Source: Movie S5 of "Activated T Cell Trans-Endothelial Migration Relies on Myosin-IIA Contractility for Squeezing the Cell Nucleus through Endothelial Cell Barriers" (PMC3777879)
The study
The authors examine what the motor protein Myosin-IIA (MyoIIA) does in activated mouse T cells during trans-endothelial migration (TEM), the passage of T cells through the endothelial cell layer of a vessel wall. They use flow chambers, T cells lacking MyoIIA, and transfers of T cells into mice.

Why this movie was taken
It follows MyoIIA live during TEM. The T cell is an activated control cell (MyoIIA not deleted) from transgenic mice expressing MyoIIA fused to GFP (green). It is on a monolayer of bEnd.3 mouse brain endothelial cells in a flow chamber under shear flow. Red is an anti-CD31 antibody stain that shows the endothelial cell junctions. The nucleus is not labelled. Single panel; each frame is a maximum projection of a spinning-disk confocal Z-stack, so height above or below the monolayer is not directly visible. One frame every 15 s; the printed clock (min:sec) runs from 00:00 to 09:45. No scale or flow direction is given. Arrows were added by the authors; blue ones mark the T cell's leading edge.

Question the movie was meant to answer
Where is MyoIIA within the T cell during TEM, and does its distribution change over time?

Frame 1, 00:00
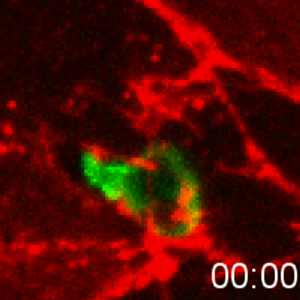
A T cell leaves the blood by crawling over the endothelium under flow, gripping it through integrins, then squeezing through, usually at cell-cell junctions. Its front advances by actin polymerisation, while MyoIIA pulls on actin filaments to generate contraction. In other crawling leukocytes this contraction helps detach the rear and push the bulky, stiff nucleus through narrow gaps. MyoIIA-GFP reports where the motor accumulates, though not directly how much force it makes; anti-CD31 outlines the borders the T cell must part. The experiment asks whether MyoIIA stays at one site or is redeployed as the cell crosses.

This T cell is already polarised and engaged with the junctional network. MyoIIA is concentrated in one narrow end, while the broader opposite part carries only a thin, weak cortical rim around a MyoIIA-poor interior. CD31 flanks the cell at the waist between these parts, with a faint strand across it, and overlaps part of the broad rim, so the cell probably straddles a junction. The MyoIIA-rich end is probably the rear and the dark interior may include the nucleus, but no arrow yet marks the front and the nucleus is unlabelled. Because the projection collapses height, overlap with CD31 cannot show whether any part has passed beneath the endothelium.

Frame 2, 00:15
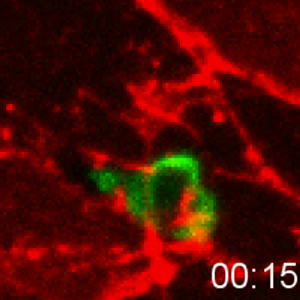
The T cell has redeployed its MyoIIA within 15 s. The motor has thinned out in the narrow end, which has shrunk toward the waist, and now forms a strong arc along one side of the broad part's cortex, where the rim was weak. Bleaching cannot explain a loss matched by a gain elsewhere. Filaments probably disassembled at one site and reassembled at the other, perhaps with help from cortical flow, although a change in cell height could alter the projected brightness.

The narrow end's withdrawal fits a contracting rear, while the broad part bulges outward past the CD31 patch, so the cell is probably shifting its contents that way. Diffuse MyoIIA now fills the narrow side of the waist, leaving one rounded, MyoIIA-poor interior under the arc. This may be the nucleus moving through the waist, with the arc contracting around it, but neither is shown. MyoIIA enrichment alone therefore no longer identifies the rear.

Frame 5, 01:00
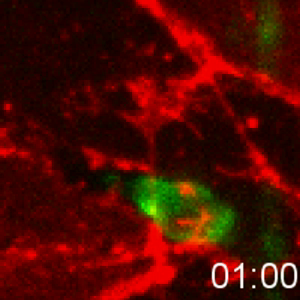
The T cell moves its bulk back and forth across the junction, and MyoIIA is redeployed with each move. From 00:15 to 00:30 the arc travels around the cortex on the side beyond the CD31 strand. By 00:45 that side has shrunk to a narrow, MyoIIA-rich process, while the rounded, MyoIIA-poor interior sits across the strand within a nearly complete cortical ring. By 01:00 the bulk has returned, leaving a bright MyoIIA focus on the side it vacated, beside the thick junction.

This order fits cortical contraction on one side pushing the contents toward the other, so the earlier suggestion of a steady outward shift was too simple. The T cell could be probing for a passage or repeatedly trying to move its nucleus through one; the projection cannot separate these. The original narrow end has almost vanished, consistent with rear withdrawal. CD31 patches still overlap the cell, so completed crossing is not established.

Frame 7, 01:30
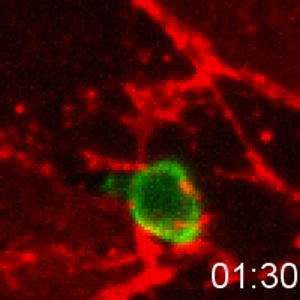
The T cell contracts the side it had just extended and gathers itself into a compact, round body beside the CD31 strand. By 01:15 the MyoIIA focus at the thick junction has faded, and the motor forms a strong arc along the opposite cortex. That cortex pulls in through 01:30, leaving a CD31 patch that overlapped the cell at or just outside its edge. Retraction where MyoIIA gathers supports local contraction, although GFP does not measure force.

The MyoIIA-poor interior, probably containing the nucleus, lies away from the arc at 01:15, against the strand, as expected if contraction pushes it there. By 01:30 MyoIIA has spread into a nearly complete ring, strongest at the pole by the thick junction, suggesting more general cortical tension.

Across the strand, a small process with weak MyoIIA persists. It could be a remaining tail or a new, actin-driven front; its low MyoIIA slightly favours a front, but the crossing direction remains unresolved.

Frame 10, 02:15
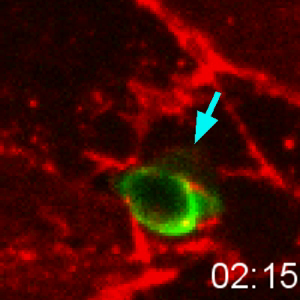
The T cell now separates a thin, spreading front from a contractile body. At 01:45 MyoIIA peaks in the cortex beside the future front while the body stretches toward the thick junction. By 02:00 that cortex has weakened and a faint fringe appears beyond it, which by 02:15 has grown into the leading edge marked by the arrow. Relaxing the cortex there probably lets actin polymerisation push out a lamella, although its thinness also dims its MyoIIA signal.

Between 02:00 and 02:15 the stretched end pulls in and MyoIIA builds a strong crescent there, curving between the dark interior and a weakly labelled bulge between CD31 patches. Contraction there could be squeezing the probable nucleus away from the crescent.

The small process across the strand merges into the body, so my slight preference for it as the front looks wrong. The lamella and bulge lie past a CD31 patch, perhaps beneath the endothelium, but the projection cannot show this.

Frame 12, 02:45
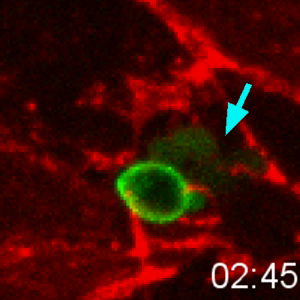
The T cell is dividing its labour: a flat front spreads outward while the bulky body stays rounded under a contractile cortex. Over 30 s the front widens into a lobed sheet with dim, diffuse MyoIIA, and a faint part reaches toward the neighbouring CD31 junction. Actin polymerisation probably drives this spreading. A thin sheet beside a rounded body fits a front already beneath the endothelium, and the short CD31 strand it meets looks fragmented and shifted by 02:45, but the projection cannot settle depth.

By 02:30 the crescent has dispersed into a nearly even ring around the MyoIIA-poor interior; by 02:45 the ring is sharper and brightest at the pole away from the bulge. The bulge rounds up, acquires its own MyoIIA rim, then shrinks. This resembles a bleb inflated by cortical pressure and pulled back by its rebuilt cortex. The body has barely moved, so the probable nucleus has not followed the front, and the squeezing I proposed did not visibly displace it.

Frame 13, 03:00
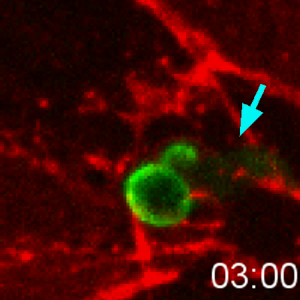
The T cell now narrows its front into one direction, pulling in one lobe while another advances. The dim lobe that spread beside the body at 02:45 has become a small, hooked protrusion on a short neck, with MyoIIA concentrated along its outer edge. Retraction with MyoIIA gathering at the rim suggests local contraction, although a sheet that thickens as it rounds up would also look brighter. A new bleb in its place is possible too.

Meanwhile the thin front, still poor in MyoIIA, extends to the neighbouring junction and overlaps it. The CD31 strand looks broken where they meet. Passing beneath this border would fit a front already under the endothelium, but parting it from above could look similar.

The bulge on the body's other flank has shrunk to a MyoIIA-rich stub, so its retraction is nearly complete. The body stays round and in place. Its MyoIIA ring has dropped on the side facing the front to about half the level of the opposite side, so the cortex may be relaxing there, but the probable nucleus still lags behind.

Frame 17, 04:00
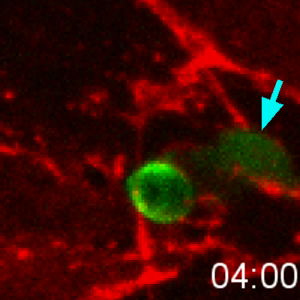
The T cell is now filling its front rather than only extending it. Over this minute the thin sheet at the neighbouring junction becomes a broad, rounded lobe with stronger but still diffuse MyoIIA, joined to the body by a dimmer bridge. Cytoplasm carrying unassembled motor is probably flowing in and thickening the lobe, since no cortical MyoIIA band forms there. The body's outline shrinks by about a tenth in the same minute, as expected if it supplies that cytoplasm.

The hooked protrusion collapses almost completely by 03:15, so its MyoIIA-rich rim probably marked contraction, as in a retracting bleb. The body stays in place. Its cortical MyoIIA remains weakest on the side facing the front, an arrangement that could push contents forward. By 03:45 its dark interior is partly filled with signal: the probable nucleus may be shifting or deforming, or the body changing height.

The CD31 strand stops at the lobe's edge and resumes along its other side. An intact border above the lobe should still show in projection, so simple passage beneath it now seems less likely than local displacement or parting.

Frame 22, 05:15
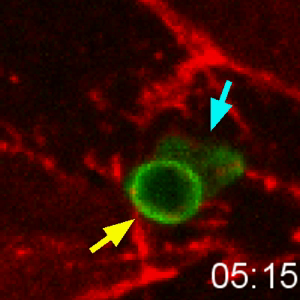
The T cell now retracts much of its front and apparently takes its contents back into the body. The lobe holds its position until about 04:30, when MyoIIA begins to rise along its outer side; by 04:45 a band has formed there, and by 05:00 the lobe has shrunk into a compact, MyoIIA-bright mass. Local contraction probably drives this, although thickening also concentrates signal. Meanwhile the body's outline widens by about a third between 04:00 and 05:00, its interior darkens and its cortical MyoIIA weakens where it had been strongest. The two parts therefore seem to exchange cytoplasm, and a slackened cortex may let the body take it back, although flattening of the body would look similar.

By 05:15 the front is smaller and dimmer and a MyoIIA-poor lobe has grown beside the body. MyoIIA has re-formed a nearly even ring around the dark interior, including on the side facing the front. This weakens my idea of one-sided pushing: the probable nucleus stays back, perhaps under general cortical tension.

The vacated CD31 border still has a gap, so the lobe was not merely hiding it; this supports local parting or displacement, but not completed crossing.

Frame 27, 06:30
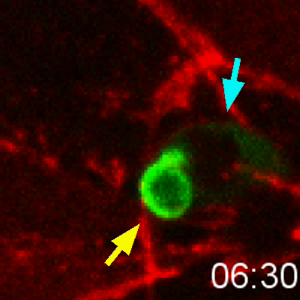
The T cell now shrinks and tightens its body while the front spreads again and a new bulk appears ahead. From 05:15 the body's outline loses over a third of its area, most of it by 06:00, and its MyoIIA cortex brightens, increasingly on the side away from the front. This fits a contracting rear pushing contents forward, although rounding upward would also shrink and brighten the projection.

The lobe beside the body swells until 05:45, then MyoIIA assembles along its rim, brightest at 06:00 on the side nearest the front. It collapses into a dense knob by 06:30. Local contraction probably drives this, as in a retracting bleb.

The front, still MyoIIA-poor, reaches farther along the CD31 borders. Between 05:45 and 06:15 the diffuse MyoIIA between body and front clears, leaving a broad dark region that is faintly rimmed by 06:30. The body's own dark interior gains signal over the same interval. These matched changes suggest that much of the nucleus moved forward then, excluding the motor from the space it entered, but a very thin sheet would look similar; crossing remains unproven.

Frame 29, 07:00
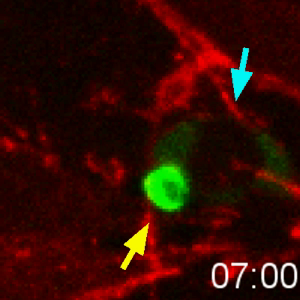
The T cell now contracts its body from behind, with MyoIIA gathering still further on the side away from the front. The ring of 06:30, already brighter at the rear, becomes by 06:45 a crescent that is weakest toward the front. By 07:00 the crescent has thickened around a body about two-fifths smaller, leaving a small, off-centre, MyoIIA-poor interior on the front side. This asymmetry supports a rear cortex squeezing contents forward, although a shrinking, rounding body would also concentrate the signal.

The dense knob merges into the body by 06:45, and a dim lobe with diffuse MyoIIA spreads beside it, probably receiving displaced cytoplasm. This lobe, the front and a faint patch on the opposite flank now surround a broad dark region wider than the remaining body. With so little dark interior left in the body, a nucleus already moved ahead and flattened there seems more likely, but a very thin sheet remains possible.

The front narrows and dims within the CD31 gap, so its advance has paused. Most of the cell may now be beneath the endothelium, but the projection cannot confirm it.

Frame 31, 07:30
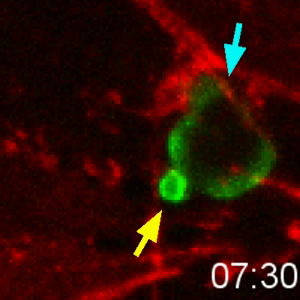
The T cell now empties its rear almost completely into the part ahead. The MyoIIA-bright body loses over half its projected area: by 07:15 it is a dense knob, too bright on the display to reveal any interior, and by 07:30 a small ring on a narrow neck. Rear contraction probably drives this final squeeze. The ring's dim centre looks too small for the nucleus and is probably leftover cytoplasm in a tail still held at the CD31 strand.

Meanwhile MyoIIA rises around the broad dark region ahead, joining separate patches into a nearly continuous rim. With the rear's volume displaced there, a nucleus filling this region is now much likelier than a thin sheet. The motor is probably released from the shrinking rear and rebuilt into a cortex around the transferred bulk.

The cell has also turned: its front advances toward a second thick CD31 junction, on the opposite side from the one where the body first stretched, while the part in the CD31 gap pulls in. That earlier advance was therefore abandoned rather than paused. The whole sequence strongly suggests near-complete crossing, though depth remains unseen.

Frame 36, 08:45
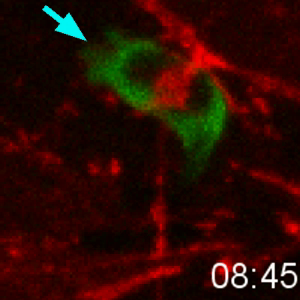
The T cell now repeats its crawling cycle in a new direction: the front extends past the second thick CD31 junction, then a contractile rear moves the bulk after it. At 07:45 MyoIIA lies near the front, but by 08:00 it forms a strong arc at the opposite cortex as a small lobe emerges beyond the CD31 patch.

That lobe fills with diffuse MyoIIA by 08:15, and by 08:30 encloses a MyoIIA-poor interior while the one near the rear crescent shrinks. The patch between them loses its MyoIIA overlap, so the probable nucleus is likely being pushed across there. By 08:45 the crescent blurs and the rear tapers as the front spreads unevenly.

The old tail knob loses its ring, becomes separated from the cell by a MyoIIA-poor gap, fades without moving and disappears by 08:30. This fits final emptying through a thin link, or a detached remnant, better than a tail pulled back into the cell. The CD31 patch stays intact where the cell overlaps it, supporting migration beneath the endothelium, although crawling above remains possible in projection.

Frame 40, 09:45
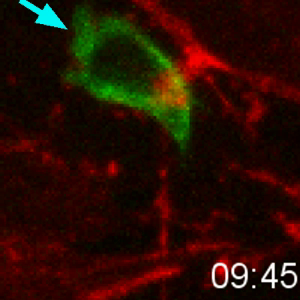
The T cell completes another crawling cycle, carrying its bulk past the CD31 patch before drawing its tail after it. MyoIIA stays strong in the rear crescent until 09:00, while the dark interior beside it shrinks and is gone by 09:15 as the one ahead enlarges. MyoIIA signal begins to return over the patch at 09:15 and fills it by 09:45, so the probable nucleus has likely passed it; the two interiors were probably one elongated nucleus spanning the patch. The crescent then weakens, and by 09:30 MyoIIA has built up along both flanks, where contraction could squeeze contents forward. At 09:45 most of the cell brightens at once, tail included, so that jump should not be read as more motor at one site. The tail tip holds until 09:15, then shortens quickly, fitting delayed detachment.

MyoIIA also briefly fills the front at 09:00, then lies behind uneven protrusions that continue advancing, so its presence there need not mean retraction. Across the movie, the motor is repeatedly redeployed around the moving bulk. The persistent CD31 patch supports migration beneath the endothelium, but the projection still cannot prove it.

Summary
A T cell crosses endothelium by extending a thin front, probably through actin polymerisation, while MyoIIA contracts the cortex around its bulk. From 00:00 to 01:30, this cell shifted its bulk across a CD31 strand and back, redeploying MyoIIA within 15-s intervals, then rounded up. From 02:00, a MyoIIA-poor front spread beyond the body, which stayed in place inside a cortical MyoIIA ring. The body shrank while the front filled (until 04:00), then widened by about a third as the front retracted (05:00), as if the two exchanged cytoplasm. From 05:15 the body shrank steadily, and MyoIIA gathered increasingly on its side away from the front, leaving a small tail by 07:30. A broad dark region, probably containing the nucleus, opened ahead between 05:45 and 06:15 and had gained a MyoIIA rim by 07:30. This sequence fits rear contraction driving the bulk through a narrow passage. The old tail had disappeared by 08:30. The cell then crawled in a new direction, with MyoIIA in a rear crescent and later along its flanks. Crossing was probably near-complete by 07:30, but the projection cannot prove it.

Other movies of the study support this reading: a control T cell (Movie S2) loses its phase-bright body above the endothelium by about 05:15, whereas a T cell lacking MyoIIA (Movie S3) spreads thin protrusions but keeps its body above for over 28 min. A later paper reports that MyoIIA mediates squeezing of the nucleus during this step [PMC7308091].

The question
MyoIIA is mainly cortical and its distribution changes repeatedly, which the movie shows clearly. It forms arcs early (00:15-01:15), a ring around the rounded body (01:30, and 02:30-06:30 while the front extends), increasingly rear-biased from 05:30, and a dense mass at the lagging rear as the body empties (06:45-07:15; the 07:00 frame is the best example). It then surrounds the transferred bulk (07:30), forms a rear crescent (08:00-08:45) and lines the flanks (09:30). The front usually carries dim, diffuse MyoIIA, though it brightens at 04:45-05:00 and 09:00. The link to stages of TEM is only partly answered: depth and the nucleus are unseen, rounding also concentrates signal, the brightest rear is saturated on the display, and GFP does not measure force.

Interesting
1. Side lobes swell, gain a MyoIIA rim, then shrink (02:15-03:15, 05:00-06:30). They may be blebs that relieve cortical pressure. The larger lobe took about 45 s to swell and 45 s to collapse; blebs typically expand for 10-30 s and retract over 1-2 min [PMC4632591], so the match is only rough. I am moderately sure; imaging membrane, actin and MyoIIA together, with acute MyoII inhibition, would test whether cortex rebuilding drives retraction.

2. The neighbouring CD31 border kept a gap after the lobe withdrew (05:15), so the front may part or displace a second junction without sending the bulk through it. I am fairly sure of the gap, less of its cause, since CD31 may redistribute without the junction opening. Live VE-cadherin and endothelial membrane labels with unprojected stacks would distinguish these.

3. The cell turned toward another junction only as its rear emptied (07:30). The lagging bulk, probably the nucleus, may have anchored it and limited its choice of direction. This is speculative, from one cell; labelling the nucleus, altering its stiffness through lamin A/C and measuring turning times across many cells would test it.

